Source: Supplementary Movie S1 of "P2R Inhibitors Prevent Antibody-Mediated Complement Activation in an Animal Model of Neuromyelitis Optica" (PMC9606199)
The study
The authors use a mouse model of neuromyelitis optica spectrum disorder, an autoimmune disease with antibodies (AQP4-IgG) against the astrocyte water channel aquaporin 4. They test drugs that inhibit purinergic P2 receptors in it.

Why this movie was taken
It compares astrocytes over time with and without the P2 receptor inhibitor NF449. Both panels show dorsal lumbar spinal cord of living, anaesthetised Aldh1l1:GFP mice, filmed by two-photon microscopy through a surgical window. Grey signal is GFP, expressed in astrocytes. Top: AQP4-IgG (heat-inactivated patient plasma) plus human serum as complement source. Bottom: the same plus NF449 (500 µM in the paper). The solutions were reapplied during imaging. Stacks were taken every 10 min for 4 h; the printed clock runs from 0 to 240 min. No scale bar is visible.

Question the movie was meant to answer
What happens to the GFP-labelled astrocytes over 4 h in each condition, and do the two conditions differ?

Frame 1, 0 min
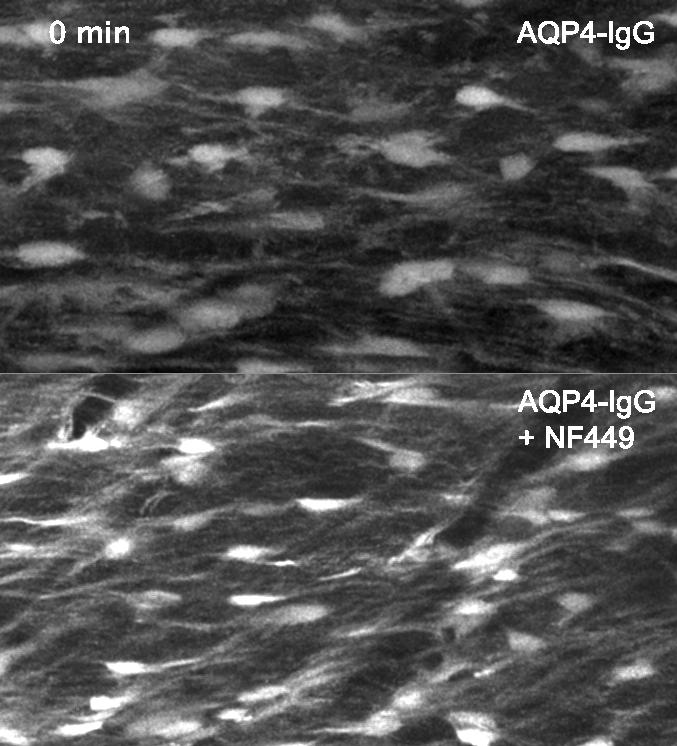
These are astrocytes of the dorsal lumbar spinal cord, probably in superficial white matter, since their somata and processes run mostly parallel, as if aligned with unlabelled axon bundles. Astrocytes buffer potassium, take up transmitter and move water, and they wrap blood vessels with endfeet rich in aquaporin 4. In the NF449 panel, bright processes border dark, GFP-free gaps that are probably vessels.

The experiment turns that water channel into a target. From other work, AQP4-IgG bound to clustered AQP4 recruits C1q from the human serum, and the complement cascade ends in membrane attack pores. Calcium and water then enter, and the cell swells and may lyse. ATP released by injured cells could worsen this through P2 receptors, the step NF449 is meant to block, although a direct effect on complement or antibody binding is also conceivable. Since GFP is soluble in the cytoplasm, its abrupt loss from a soma would report membrane rupture, whereas rounding would suggest swelling.

At 0 min, astrocytes in both conditions look intact: their somata are filled with GFP, many are spindle-shaped, and fine processes form a continuous mesh between them. The NF449 field starts brighter and more contrasted, so each astrocyte population should be judged against its own baseline.

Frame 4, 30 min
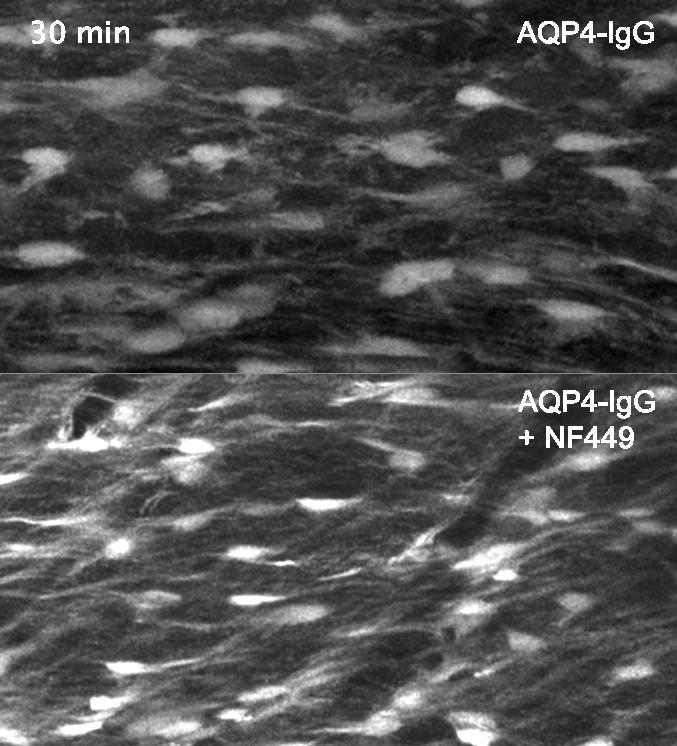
No astrocyte in either condition visibly loses its GFP or rounds up by 20 min: the same somata remain filled and keep their tapered processes, with only small differences that a slight shift in focal depth could explain. Astrocyte membranes therefore still retain cytoplasmic protein, and NF449 makes no visible difference yet. This doesn't show that the attack hasn't begun, because antibody binding, early complement deposition and calcium entry can all precede GFP loss. The delay probably includes diffusion of antibody and complement into the cord, then build-up of enough pores to exceed membrane repair and complement regulators such as CD59.

The 30 min image is identical to the 0 min image in both panels, although the tissue differs at 10 and 20 min, so one of the two is a repeat printed with another time. It can't independently show survival to 30 min, and the 0 min baseline is also less certain.

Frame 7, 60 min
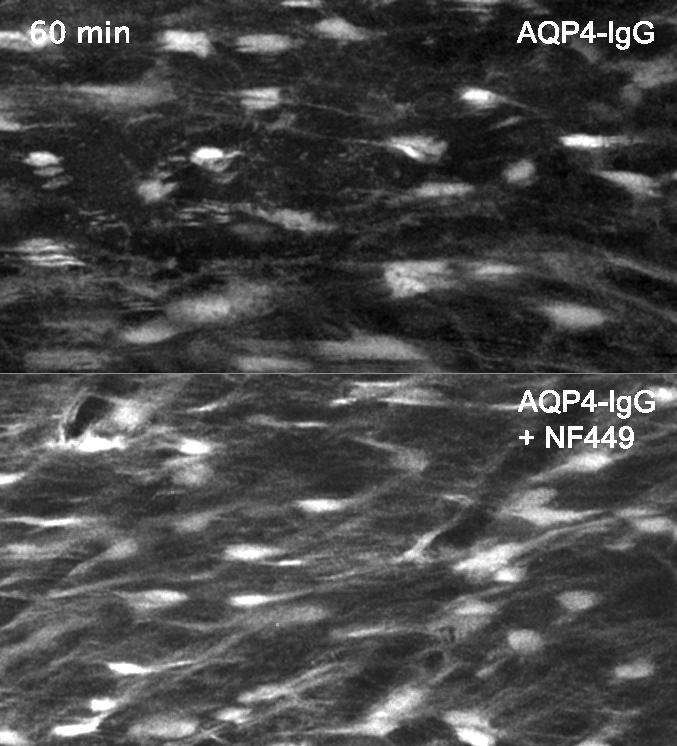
The AQP4-IgG astrocytes now show the first sign of injury: their somata shrink while the processes between them fade. Cells still look intact at 40 min. By 60 min the median soma area has fallen by about a third, most somata look brighter and still hold their GFP, and the mesh has thinned, especially around the cluster where puncta dot the darkened neuropil. With NF449, soma area hardly changes over the same 20 min.

Both changes come together, so the movie doesn't say which starts first. Fine processes may be a weak point, since a few pores could make them bead, retract or leak. Compact somata argue against swelling at this stage and suggest early water loss: in red cells attacked by a bacterial pore-forming toxin, calcium entry opens potassium and chloride channels, and the cells shrink before they swell and lyse (PMC3705273). Whether astrocytes do the same is a guess, and a focal shift could contribute. The striped, split somata are breathing or pulse motion, not fragmentation.

With NF449, astrocytes keep most somata and long processes, and the vessel-like gap keeps its GFP border. A few cells dim, probably from focus. This difference fits protection or delay, but is still early and comes from one field each.

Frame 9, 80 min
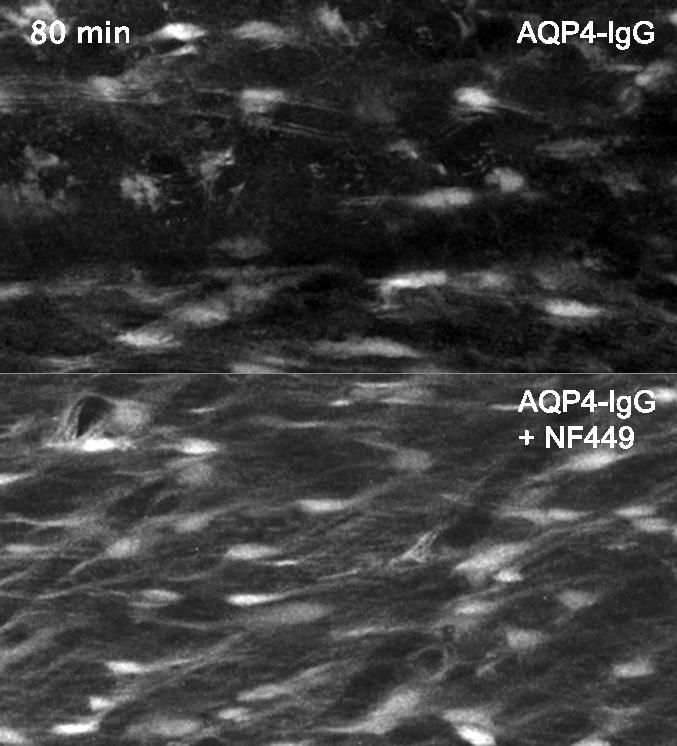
Astrocytes exposed to AQP4-IgG now begin losing their cell bodies, and the first go by 70 min. A spindle-shaped soma beside the damaged cluster, still filled at 60 min, has gone, and smooth, pale, rounded and branched GFP profiles lie around its place; a second soma at the edge of the cluster is reduced to a dim, ragged streak. The other cluster cells are still bright at 70 min but very compact, and the median soma area is now about half that at 40 min. By 80 min several of them have also lost their filled outline, leaving ragged GFP remnants in darkened neuropil. Loss within one 10 min interval fits membrane pores outpacing repair, letting cytoplasmic GFP escape.

The pale profiles appear as the filled soma disappears, which suggests swollen astrocyte parts with diluted cytoplasm, although leaked GFP in a confined space or endfeet around a vessel can't be excluded. Most are gone by 80 min, but a pale oval first visible at 60 min persists. Some focal shift is evident, but nearby spindle-shaped somata remain filled, so it is unlikely to explain the whole loss. This patchiness probably reflects uneven antibody and complement access, or differing AQP4 clustering and complement regulation.

With NF449, nearly all the same somata and their long processes persist, only slightly dimmer overall, which strengthens the case for protection or delay.

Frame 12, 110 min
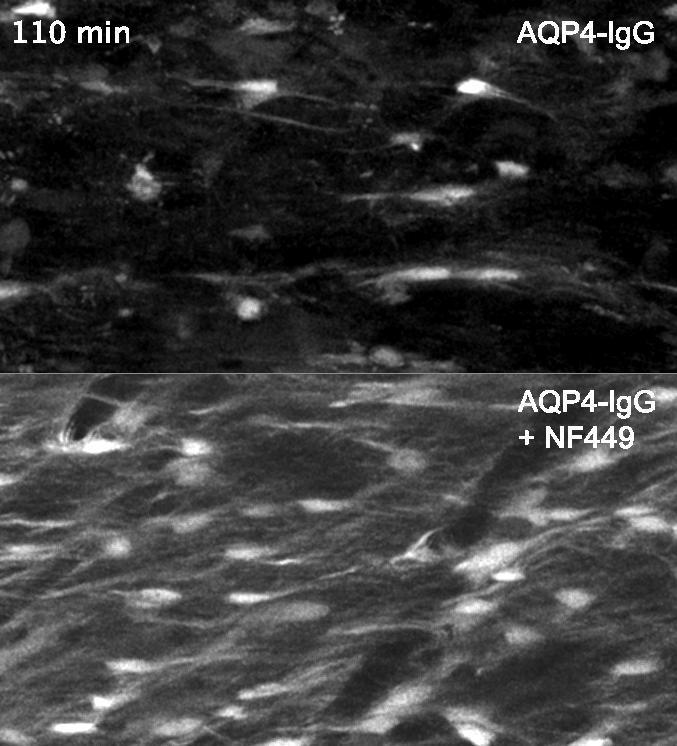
Lytic injury in the AQP4-IgG condition now spreads to astrocytes that were intact at 80 min, and it often passes through a pale, swollen-looking stage. In the group below the first damaged cluster, one soma rounds up and brightens by 90 min. By 100 min it has gone, and a broad, even GFP expanse with sharp edges fills the area. The expanse covers roughly ten times the area of a typical soma, so it is more likely GFP pooled from several cells or held in large swollen endfeet than one swollen soma; GFP leaked into a confined space would look similar. It fades by 110 min. A neighbouring soma, pale at 90 min and enclosed by the expanse at 100 min, is now a small bright sphere, probably condensed but still holding GFP.

A spindle-shaped astrocyte farther along turns ragged, pale and lobed, then disappears too, which supports swelling before rupture. Several neighbours still hold GFP and thin processes, so lysis remains asynchronous.

With NF449, nearly all somata and most of the process mesh persist. Vessel-like gaps become clearer, and the mesh beside the small GFP-rimmed holes next to one of them dims by about a quarter relative to the field. A depth shift could explain both, but local process injury is possible in that patch. Protection or delay of soma lysis therefore now extends to 110 min.

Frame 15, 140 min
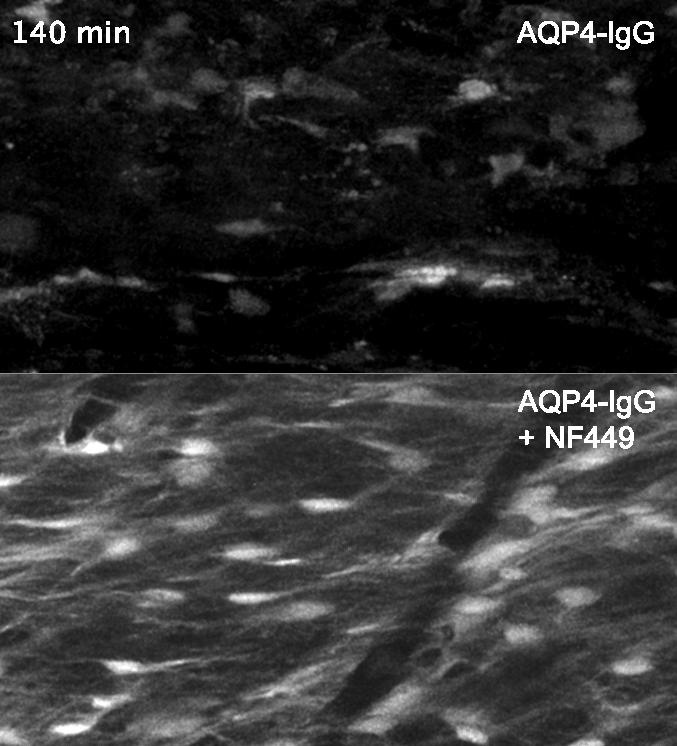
Lysis in the AQP4-IgG condition now reaches most of the remaining astrocytes, and one shows the sequence clearly. A spindle-shaped soma still filled at 110 min is replaced by pale, lobed GFP at 120 min, a faint haze at 130 min, and only scattered puncta by 140 min. This probably means swelling and blebbing, then rupture, with GFP dispersing through the extracellular space and beaded process remnants left behind.

The two bright astrocytes above it lose most of their long processes and dim, one rounding up, while new pale, lobed profiles appear nearby. The small bright sphere holds its GFP to 120 min, then broadens and fades, so even a condensed soma fails late. The adjoining pair of somata below stays bright but turns granular.

With NF449, most somata and processes persist. Its oblique GFP-free vessel is more continuous. The small GFP-rimmed holes beside it have been there since the start, so they are more likely unlabelled cells or capillaries in cross-section than new vacuoles. The darkened patch of mesh next to them has not fully recovered. Protection or delay of soma lysis extends to 140 min.

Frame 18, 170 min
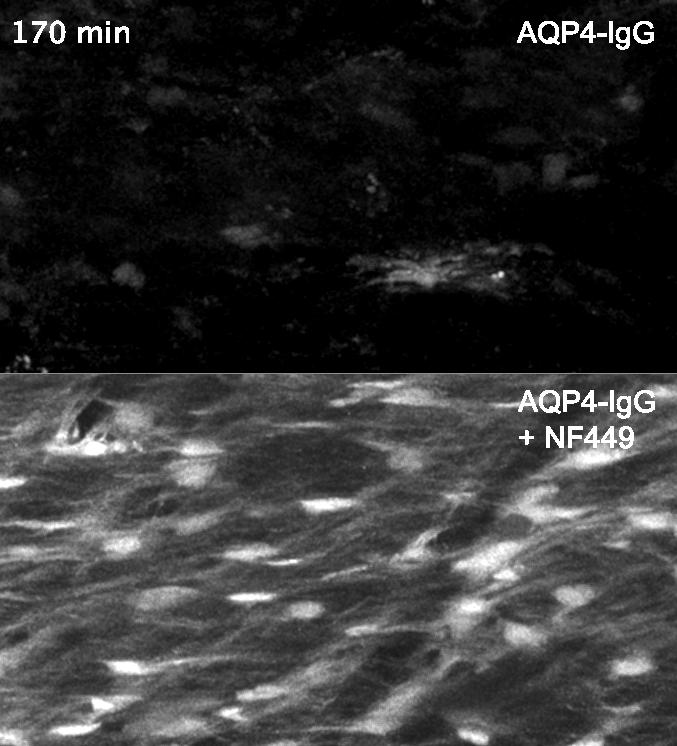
Most of the astrocytes that were still filled in the AQP4-IgG condition now lose their cytoplasm, but at least one of the last pair still holds GFP. The branched upper cell shrinks to a short frayed strand by 150 min, breaks into beads by 160 min and is almost gone by 170 min, while its rounded neighbour and the broad pale profile beside it fade more gradually, perhaps as diluted GFP leaks away. A compact soma near them gives way to a row of pale, rounded lobes by 150–160 min, which then fade, again as if it swelled and blebbed before rupture.

Of the adjoining pair below, one soma stays bright to 160 min while the other dims and turns granular. At 170 min both look like a frayed bundle of strands, with a bright core remaining in the first and one bright punctum in the second. Tissue motion or a depth shift could split the outline this way, so rupture can't be read from it. Their late survival may reflect lower complement exposure or better membrane repair. A few dim, rounded profiles remain, but GFP alone can't show whether they are viable.

With NF449, filled somata and most of the process mesh persist to 170 min. The vessel-like gap is again partly crossed by processes, so its earlier clarity was probably focal depth, not lasting dilation. One soma looks rounder, but a depth shift could explain this too.

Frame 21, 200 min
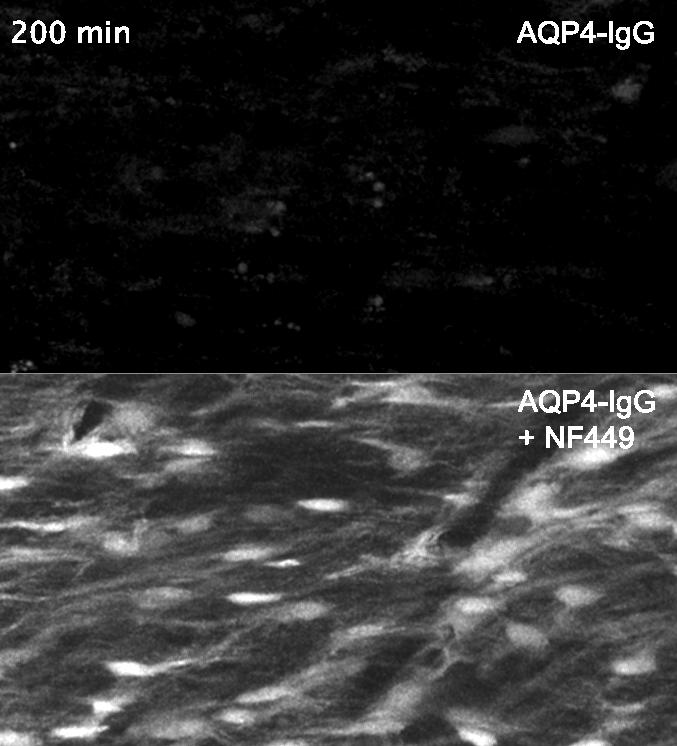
The last strongly filled AQP4-IgG astrocyte now loses its cytoplasm, leaving almost no intact GFP-filled cell in this field. One of the adjoining pair again shows a compact, bright soma at 180 min, so the frayed strands at 170 min came from motion or another depth. Beside it, a smooth, pale lobe appears at 180 min over the dim second cell and is gone by 190 min, repeating the swelling-then-rupture pattern. The bright soma keeps a tapered process until 190 min, then gives way to faint haze by 200 min. A dim profile elsewhere stays in place, so focus alone is unlikely to explain this. Small round puncta remain, probably resealed membrane fragments holding trapped GFP.

With NF449, most somata and the process mesh persist. The vessel-like gap clears at 180 min and is partly covered again afterwards, which fits focal shifts. A few somata dim, but none clearly follows the swelling-to-loss sequence, so protection or delay extends to 200 min.

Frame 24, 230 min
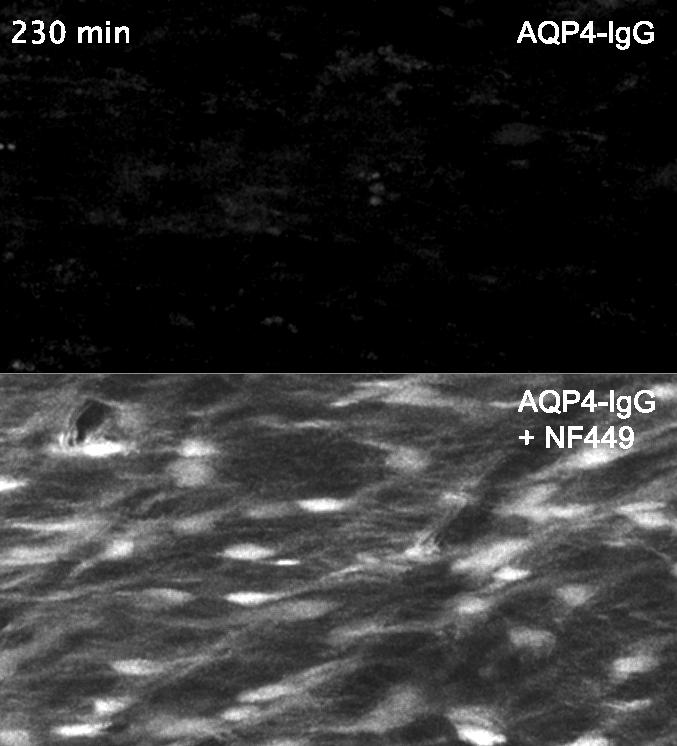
The AQP4-IgG field has passed from active lysis to the slow fading of what is left. No filled astrocyte remains to fail, and the faint remnants dim: a profile that had stayed in place is almost gone by 230 min, and most isolated puncta disappear, probably as trapped GFP leaks, degrades or drifts out of the plane. One small bead cluster, a curved strand of fine beads and a faint oval persist, but none has recognisable astrocyte structure. A pale profile brightens at 220 min where a pale oval was last clear at 180 min, so it is probably an old remnant passing through focus rather than another rupture. Some remnants may therefore still lie just outside the plane.

With NF449, most somata and long processes still hold GFP, so protection or delay extends to 230 min. Somata that look irregular or cut off at 200 min are smooth and rounded again by 220 min, much as they were earlier, which fits a depth shift rather than swelling. The small holes beside the vessel-like gap lose their GFP rims by 230 min, next to the patch of mesh that has been dim for most of the past two hours. Local process injury there is possible, but no soma beside it ruptures.

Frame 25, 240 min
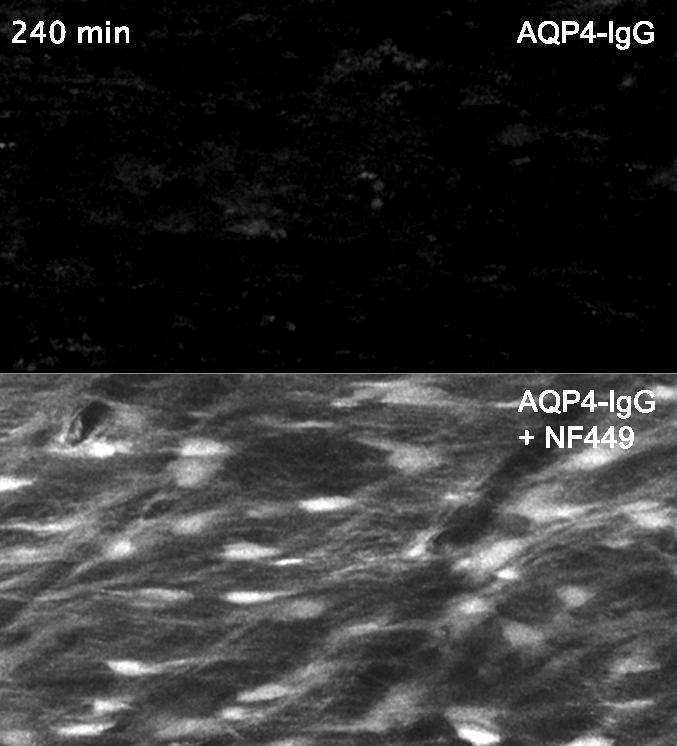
By 240 min the astrocytes have reached clearly different endpoints. With AQP4-IgG, a few beads, the faint oval and haze remain. No astrocyte refills with GFP, as expected if loss reflects lysis rather than a passing focal shift, although most of the panel is now at the black limit of the display, so very weak GFP would not show.

With NF449, most astrocytes still hold GFP in somata and long processes, so their membranes largely remain intact: 46 of 49 tracked somata keep over 40% of their starting contrast against their surroundings, compared with 1 of 36 positions with AQP4-IgG, where no filled soma is visible. The mesh beside the small holes stays dim, so limited process injury or a lasting change of depth there can't be excluded.

NF449 therefore coincides with strong protection, or a delay beyond 4 h. Survival under what were probably similar imaging conditions also argues against bleaching as the main cause of loss. GFP can't identify the protected step. 500 µM far exceeds NF449's roughly 1 nM potency at P2X1 (PMC4340402). Another P2 antagonist, PPADS, protects cultured cells from lysis by human serum (PMC3793916), but it also blocks a bacterial pore-forming toxin directly (PMC5666378), so effects upstream of pore formation remain possible. One field per condition can't show how consistent this is.

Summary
Astrocytes carry aquaporin 4, so AQP4-IgG marks them for complement; from other work, the resulting membrane pores admit calcium and water. Because their GFP is cytoplasmic, these cells report rupture by losing it. With AQP4-IgG, the astrocytes looked intact to 40 min (the 30 min image repeats 0 min). By 50–60 min their process mesh thinned while somata stayed filled but shrank, to about half their area by 70 min. The first somata failed by 70 min and several more by 80 min. From 90 to 170 min lysis spread from cell to cell, and several astrocytes became pale and lobed before vanishing, probably swelling and then bursting. The last bright soma was lost by 200 min, and by 240 min only faint haze, a dim oval and a few beads remained. With NF449, most astrocytes kept filled somata and long processes for all 4 h. Most of their changes were reversible and fit focal shifts, but one patch of mesh dimmed from about 90 min and stayed dim. NF449 therefore coincided with preserved membranes, whether by P2 receptor block or by interference with antibody or complement.

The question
With AQP4-IgG, nearly all GFP-labelled astrocytes in the field lose their cytoplasm: processes begin to fail by 60 min, the first somata by 70 min, most by 140 min, and essentially all by 200 min. With NF449, most of the same astrocytes are recognisable at 0, 60, 140, 200 and 240 min; 46 of 49 tracked somata keep over 40% of their contrast at the end, against 1 of 36 positions without it, where no filled soma is visible. The movie shows this difference clearly for these two fields; the 140 and 240 min frames show it best. It answers only partly whether NF449 protects in general, since each condition has one field and no complement-free or antibody-free control is shown. It can't separate lasting protection from delay beyond 4 h, or identify NF449's target.

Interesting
1. Astrocyte somata shrink as their processes thin, before any soma is lost, and only later do cells look swollen. Red cells attacked by a bacterial pore-forming toxin also shrink before they swell, through calcium-activated potassium and chloride channels (PMC3705273), so early pores could do the same here. I am fairly sure of the shrinkage, which NF449 cells lack, less of its cause, since focus shifts. Imaging calcium, a membrane label and AQP4-IgG together, with those channels blocked, would test it.

2. Astrocytes lyse asynchronously, beginning in one cluster, while one neighbour holds out to 190 min. ATP from dying cells could relay injury, or complement access and CD59 could vary. I am confident of the asynchrony, unsure of any relay. An extracellular ATP sensor, labelled C5b-9, apyrase and CD59-deficient astrocytes could separate these.

3. A small bead cluster keeps GFP in nearly the same place from about 160 to 240 min, after the cells around it are gone. The beads could be resealed astrocyte fragments or debris inside microglia. I am fairly sure they persist, unsure what they are. A microglial reporter plus membrane dye and longer imaging would tell.

